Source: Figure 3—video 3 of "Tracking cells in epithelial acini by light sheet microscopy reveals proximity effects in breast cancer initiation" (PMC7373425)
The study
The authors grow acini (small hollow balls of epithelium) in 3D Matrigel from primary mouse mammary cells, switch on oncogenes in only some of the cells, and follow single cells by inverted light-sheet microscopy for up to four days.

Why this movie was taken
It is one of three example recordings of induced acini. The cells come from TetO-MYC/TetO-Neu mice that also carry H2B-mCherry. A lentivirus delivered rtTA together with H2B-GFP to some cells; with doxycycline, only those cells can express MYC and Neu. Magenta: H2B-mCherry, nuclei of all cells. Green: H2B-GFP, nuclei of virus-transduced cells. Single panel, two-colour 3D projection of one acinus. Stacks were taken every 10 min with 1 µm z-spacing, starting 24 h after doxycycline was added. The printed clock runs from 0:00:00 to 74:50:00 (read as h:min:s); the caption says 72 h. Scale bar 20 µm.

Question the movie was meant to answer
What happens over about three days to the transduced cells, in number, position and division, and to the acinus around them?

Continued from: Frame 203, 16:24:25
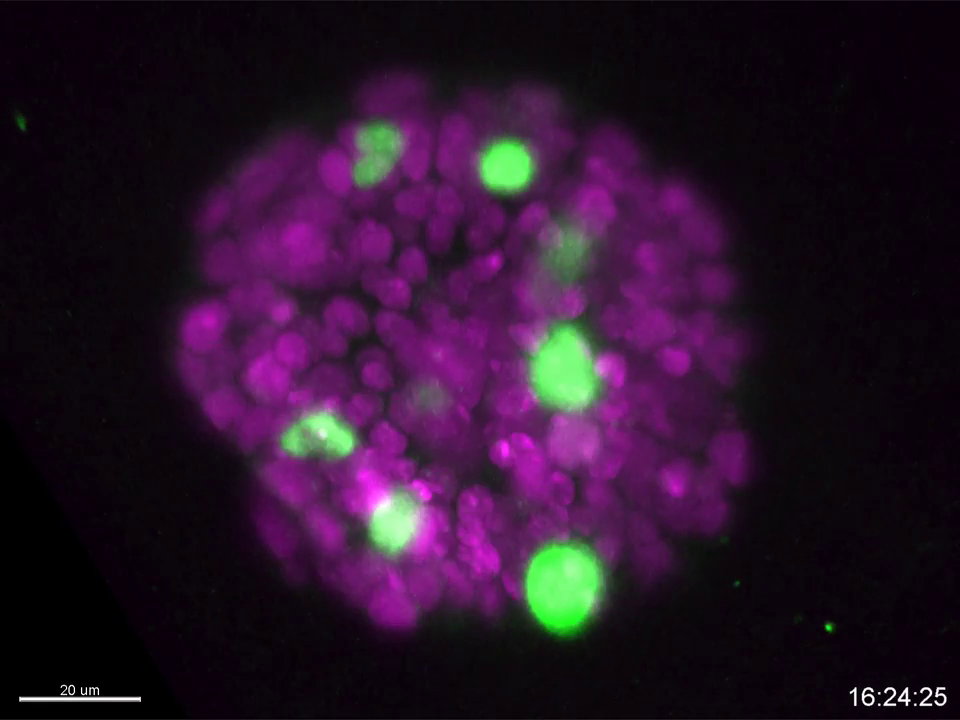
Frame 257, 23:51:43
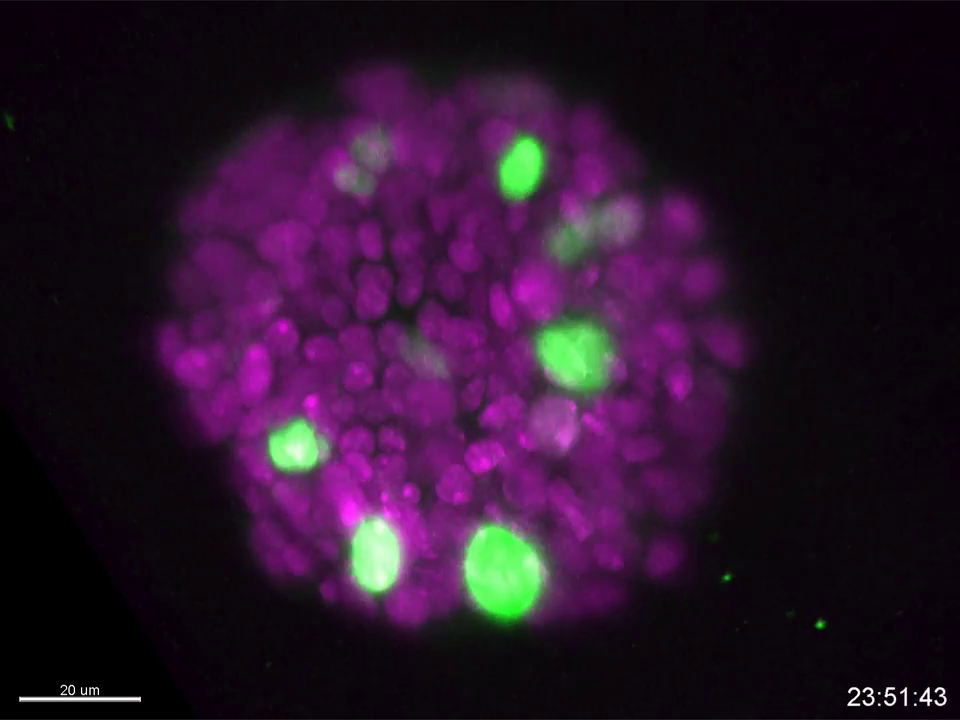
The transduced cells keep rearranging nearly 48 h into doxycycline without a clear new division. The brightest cell slows from 5 to 7 to about 1 µm per hour beyond drift. It and the neighbouring oval one both shift along the margin, closing from about 30 to 21 µm, so their meeting would be convergence, not clonal growth. The brightest nucleus, about 13 by 16 µm, repeatedly changes outline but stays single; its projected area is now more than twice that at 0:00, a slow rise that has run since the first hours.

The lobed nucleus looks split at 17:47, then bent and later compact, so a folded nucleus or overlap is likelier than anaphase. The first daughters remain paired about 15 h after division, but their H2B-GFP fades gradually, probably because they lie deeper; dilution by division would add nuclei.

A faint, blurred nucleus that already looked long and two-lobed near 12 h shows two parts about 8 µm apart at 22:39, without condensed chromatin. Their unequal GFP-to-mCherry balance favours a second cell overlapping it over division, though neighbours' mCherry could mislead. About eleven H2B-GFP nuclei are now visible, several very faint, while the acinus stays about 95 µm wide.

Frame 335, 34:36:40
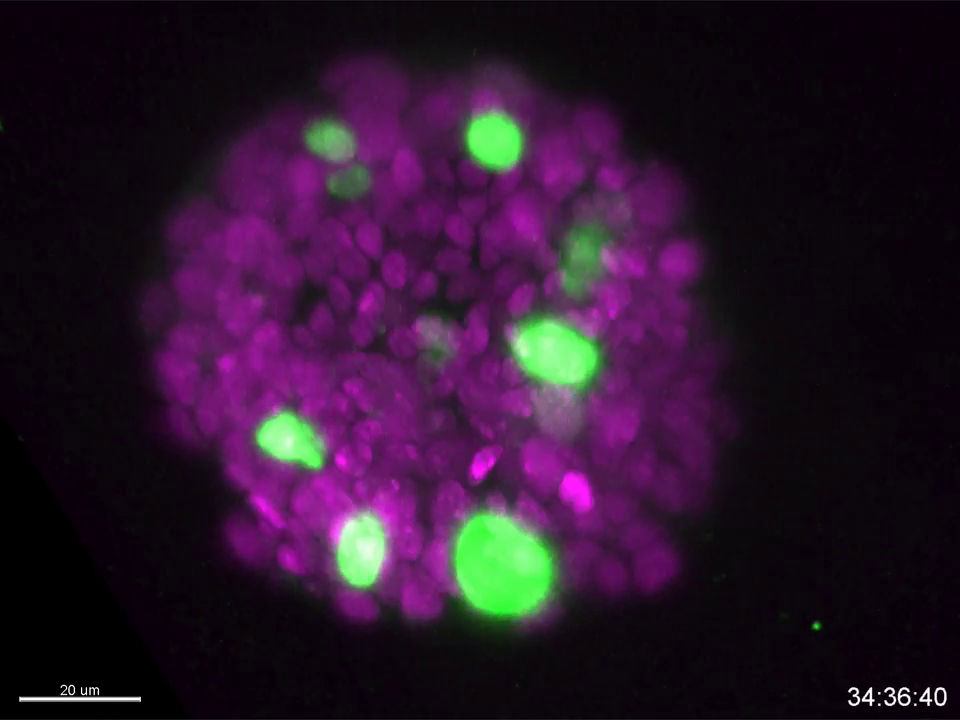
The acinus holds a stable number of transduced cells more than 58 h into doxycycline, while its brightest one enlarges instead of splitting. That nucleus stretches to about 12 by 18 µm by 27:30, then mainly broadens after 31 h, ending near 16 by 17 µm. Growth with DNA replication but no division is possible, although flattening, reorientation or glare could contribute.

The large nucleus looks divided at 25:25 but is single again by 27:30, so folding or overlap fits better than mitosis. The brightest and oval cells end about 24 µm apart, so the convergence I reported did not continue. The two daughters of the 8:15 division are still side by side, roughly 6 to 9 µm apart, some 26 h after their birth, and neither has divided again. One of them brightens and sharpens more than the other, probably by moving shallower, though reporter accumulation is possible.

An untransduced nucleus remains narrow and intense for about nine hours, too long for ordinary mitosis; compaction, perhaps in a dying cell, or an edge-on view could explain it. The acinus stays about 95 µm wide, with no clear clonal expansion.

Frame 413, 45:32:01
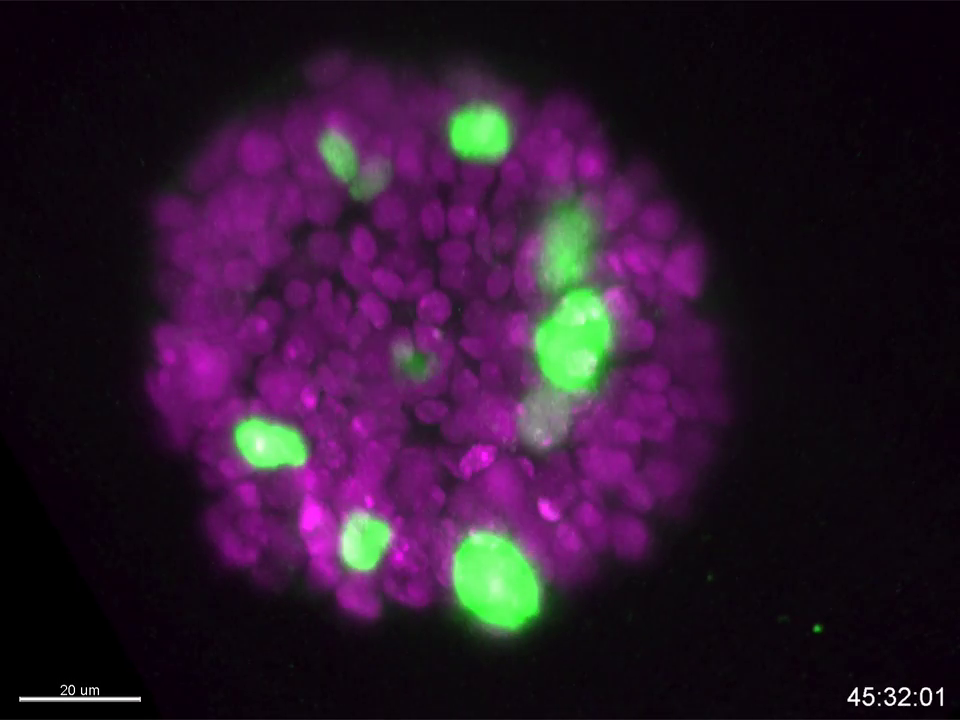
The transduced cells survive nearly 70 h into doxycycline but still form no expanding clone: about eleven H2B-GFP nuclei remain and none clearly divides. The brightest cell's nucleus narrows, re-broadens and narrows again, ending near 14 by 17 µm, so the broadening I reported was at least partly reorientation or deformation. Its cell edges outward but stays at the acinus.

The other large nucleus broadens from about 14 by 10 to 12 by 17 µm while remaining single. Replication without division is possible, as is flattening. Near 43:48 a pale, round body appears within its outline. It is sharply bounded and carries its own bright H2B-mCherry spots, so it is probably a small untransduced nucleus crossing the line of sight rather than an inclusion.

Between these two large cells, the narrow, intense untransduced nucleus stays whole and compact, with several bright clumps; a small bright speck lies beside it only briefly near 40 h. Similar clumps were visible in it more than ten hours earlier, and mouse nuclei normally gather their pericentromeric DNA into dense chromocentres (PMC9616805), so clumping alone is not evidence of fragmentation or death. A second, smaller intense nucleus nearby could still be a dying cell. The acinus holds at about 95 µm.

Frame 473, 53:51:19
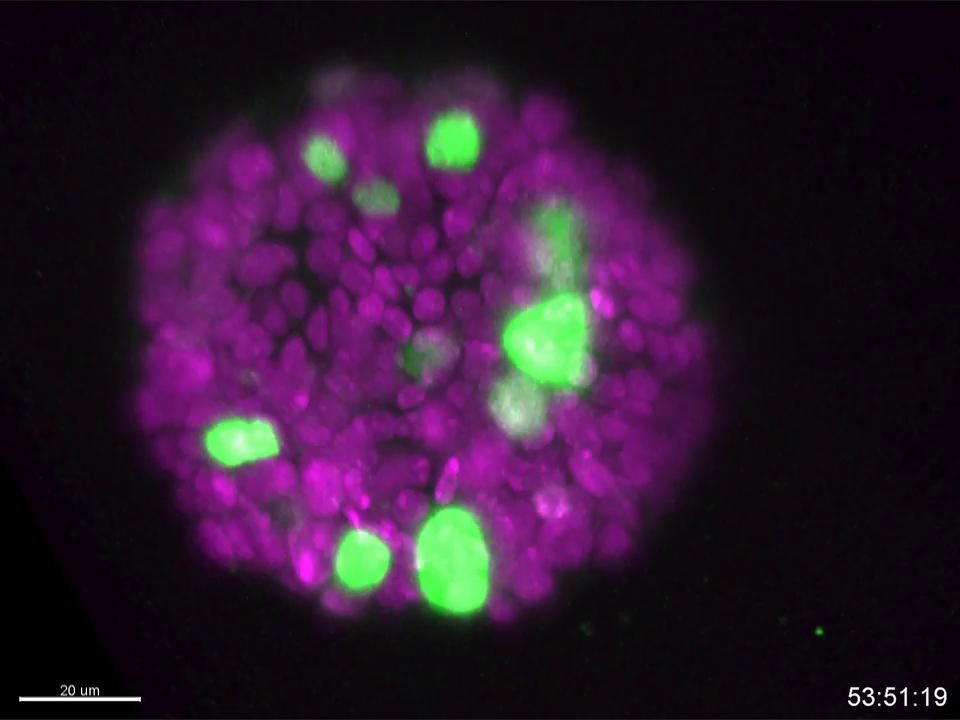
The transduced cells keep moving as individuals nearly 78 h into doxycycline, with no clear division. The brightest cell, which had edged outward, slides back along the margin toward the oval one; their nuclei close from about 23 to 15 µm, mostly after 48 h. If they meet, it would be convergence, not clonal growth. Meanwhile the two daughters of the 8:15 division spread from about 7 to 10 µm, so even true sisters drift apart while unrelated cells approach, and distance is a poor guide to kinship here.

The other large nucleus shifts away from the pale, round body, which is left outside it by about 49 h as an ordinary untransduced nucleus, confirming that it was a neighbour in overlap. The large nucleus then tilts and becomes wedge-shaped by 53:51 without splitting, probably squeezed by neighbours. A faint nucleus beside it brightens in both labels, favouring movement into clearer view over H2B-GFP accumulation alone.

The narrow, clumped untransduced nucleus persists as one body, which argues against fragmentation, although its tracking is uncertain. About eleven H2B-GFP nuclei remain, plus a very faint one newly detectable at the polar margin, and the acinus stays about 95 µm wide.

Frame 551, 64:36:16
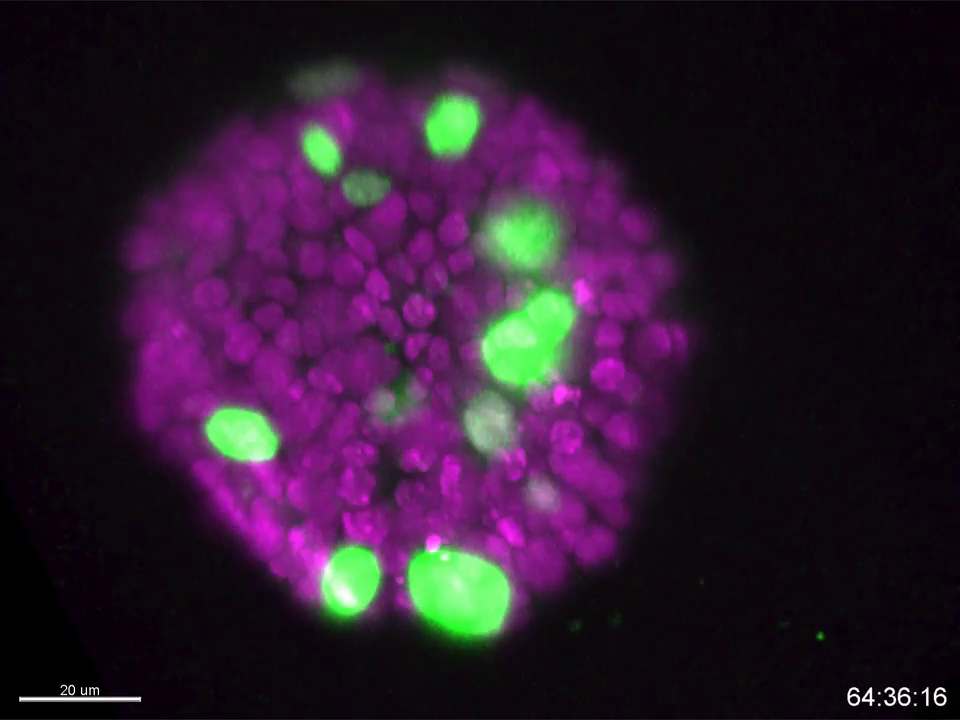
The acinus is losing its even roundness as its two brightest marginal transduced cells move outward, nearly 89 h into doxycycline. The brightest cell and its oval neighbour shift 4 to 5 µm toward the matrix while the other marked cells drift slightly the opposite way, and the untransduced margin beside them flattens into a straight edge. Neu-driven motility or altered adhesion could cause this; local crowding could too, and neither cell has left. Their nuclei end about 18 µm apart, so the earlier convergence has partly reversed. The brightest nucleus tilts and broadens to about 17 by 15 µm without dividing.

The other large nucleus rounds by 55:25, then develops two unequal lobes from about 59 h. Five hours of slow lobing does not suit anaphase; a deformed nucleus or a second one sliding into overlap is likelier.

Small, intense H2B-mCherry bodies appear beside the brightest nucleus, possibly fragments of dying neighbours. I see no clear transduced division or expanding clone.

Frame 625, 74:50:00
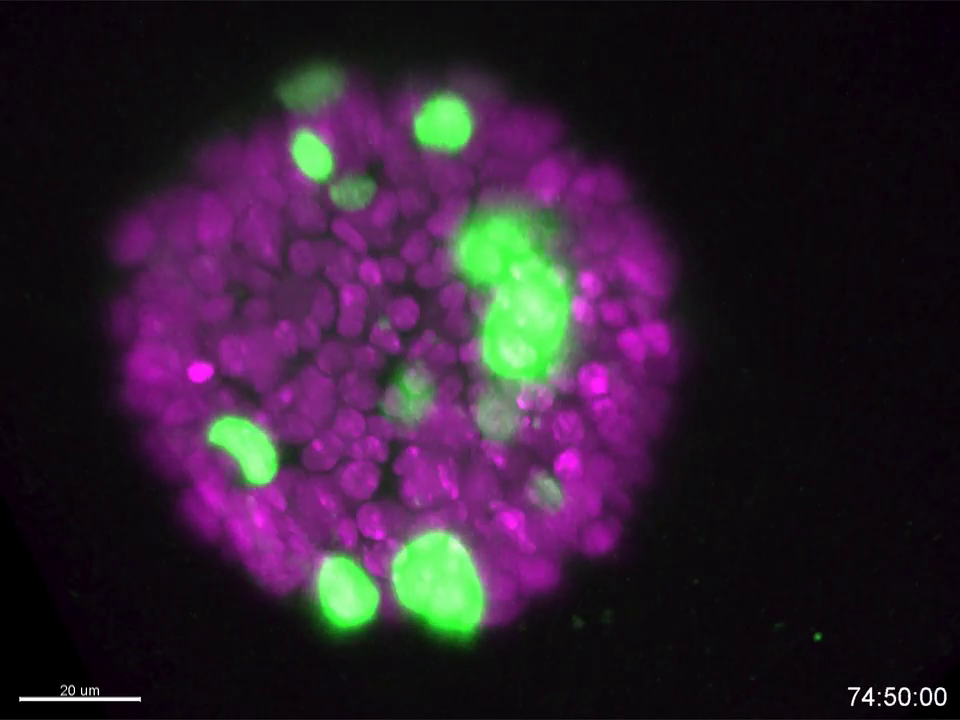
The transduced cells end the recording, nearly 99 h into doxycycline, as large, mobile individuals. About twelve H2B-GFP nuclei remain, some very faint, after only one clear division, and its two daughters still lie about 9 µm apart without having divided again. This acinus therefore shows survival and movement of transduced cells without strong clonal growth.

The two unequal lobes of the large nucleus draw into one outline near 66:00, separate again behind a deep waist from about 67:00 to 67:54, then merge by 68:25 into an oval that ends near 14 by 20 µm. At 67:02 one lobe dims while the other stays bright. Parting and rejoining within two hours does not suit mitosis; two nuclei at different depths, in one cell or two, now fit better than one growing nucleus. The blurred cell beside it closes from about 17 to 13 µm after 68 h until their signals overlap; it approached, so they are not new daughters. A dimmer lobe beside it could be a second nucleus.

Another transduced nucleus bends slowly into a crescent, probably squeezed by neighbours. A small, intense H2B-mCherry body newly appears by 73:16, perhaps a dying or mitotic untransduced cell.

The flattened margin partly rounds again, so much of the shape loss I reported was transient; the acinus remains about 95 µm wide.

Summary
Mammary epithelium normally holds its cells in place through adhesion to matrix and neighbours. Here MYC, which promotes growth and cell-cycle entry, and Neu, a receptor kinase, could be induced in scattered transduced cells. At 0:00:00 six were readily seen and at least two more were very faint, all single and dispersed. The epithelium was fluid from the first hours, with cells changing neighbours while staying cohesive. One transduced cell divided at about 8:15; its daughters stayed neighbours, about 6 to 10 µm apart, to the end and did not clearly divide again. The brightest cell migrated about 15 µm along the surface, mostly at 14:20–16:24, then slowed. Its nucleus enlarged from the first hours until about 34 h and then levelled off. H2B-GFP rose in most labelled nuclei over the first 15 h, probably reporter accumulation plus movement into clearer view. Two marginal cells pushed outward around 64 h, and the flattened margin partly rounded again by the end. The acinus's mean projected diameter rose from about 88 to 94 µm by 16 h, perhaps partly by turning, then held near 95 µm.

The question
The movie answers partly. Visible labelled nuclei rose from six (0:00:00) to eight (6:21), eleven (34:36) and twelve (74:50), but most of the rise is visibility: some were already faintly present at the start, and only one clear division added a cell. Following the labelled nuclei about every half hour showed no other clear pair of daughters, although overlap could hide one. Transduced cells survived, moved individually and formed no expanding clone; the brightest and oval ones converged from about 38 to 16 µm. None clearly left. By contrast, labelled patches expand in the two companion recordings of induced acini, and a labelled pair there becomes four cells, so a clone of that kind would be recognisable here. One projected acinus, without uninduced control cells, cannot show whether MYC and Neu caused any of this.

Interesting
1. The brightest nucleus more than doubled its projected area by about 16 h and roughly tripled it by 34 h without visible division. This could mean replication without division, or flattening; MYC enhances paclitaxel-induced endoreduplication in other cells (PMC2673584). Confidence in enlargement is moderate, since glare adds size; in polyploidy, low. A second very large outline parted into two lobes near 67:30, so it may be two overlapping nuclei. Test: 3D volume, DNA content and EdU, with rtTA-free H2B-GFP controls.

2. The blurred transduced cell closed on the large one after 68 h, while true sisters had drifted to about 10 µm by 53:51, so proximity alone misidentifies clones. Confidence in projected approach is fairly high; in contact or attraction, low. Test: 3D tracking with membrane labels and multicolour lineage barcodes, against randomised tracks.

3. Some untransduced nuclei near transduced cells looked small and intense. One stayed narrow and clumped for over a day without breaking up, so its clumps may be normal mouse chromocentres; compact bodies near 64 h and 73 h are better candidates for death. Confidence that transduced cells cause it is low. Test: a live caspase reporter, mapping condensed nuclei by distance from transduced cells, with and without doxycycline.

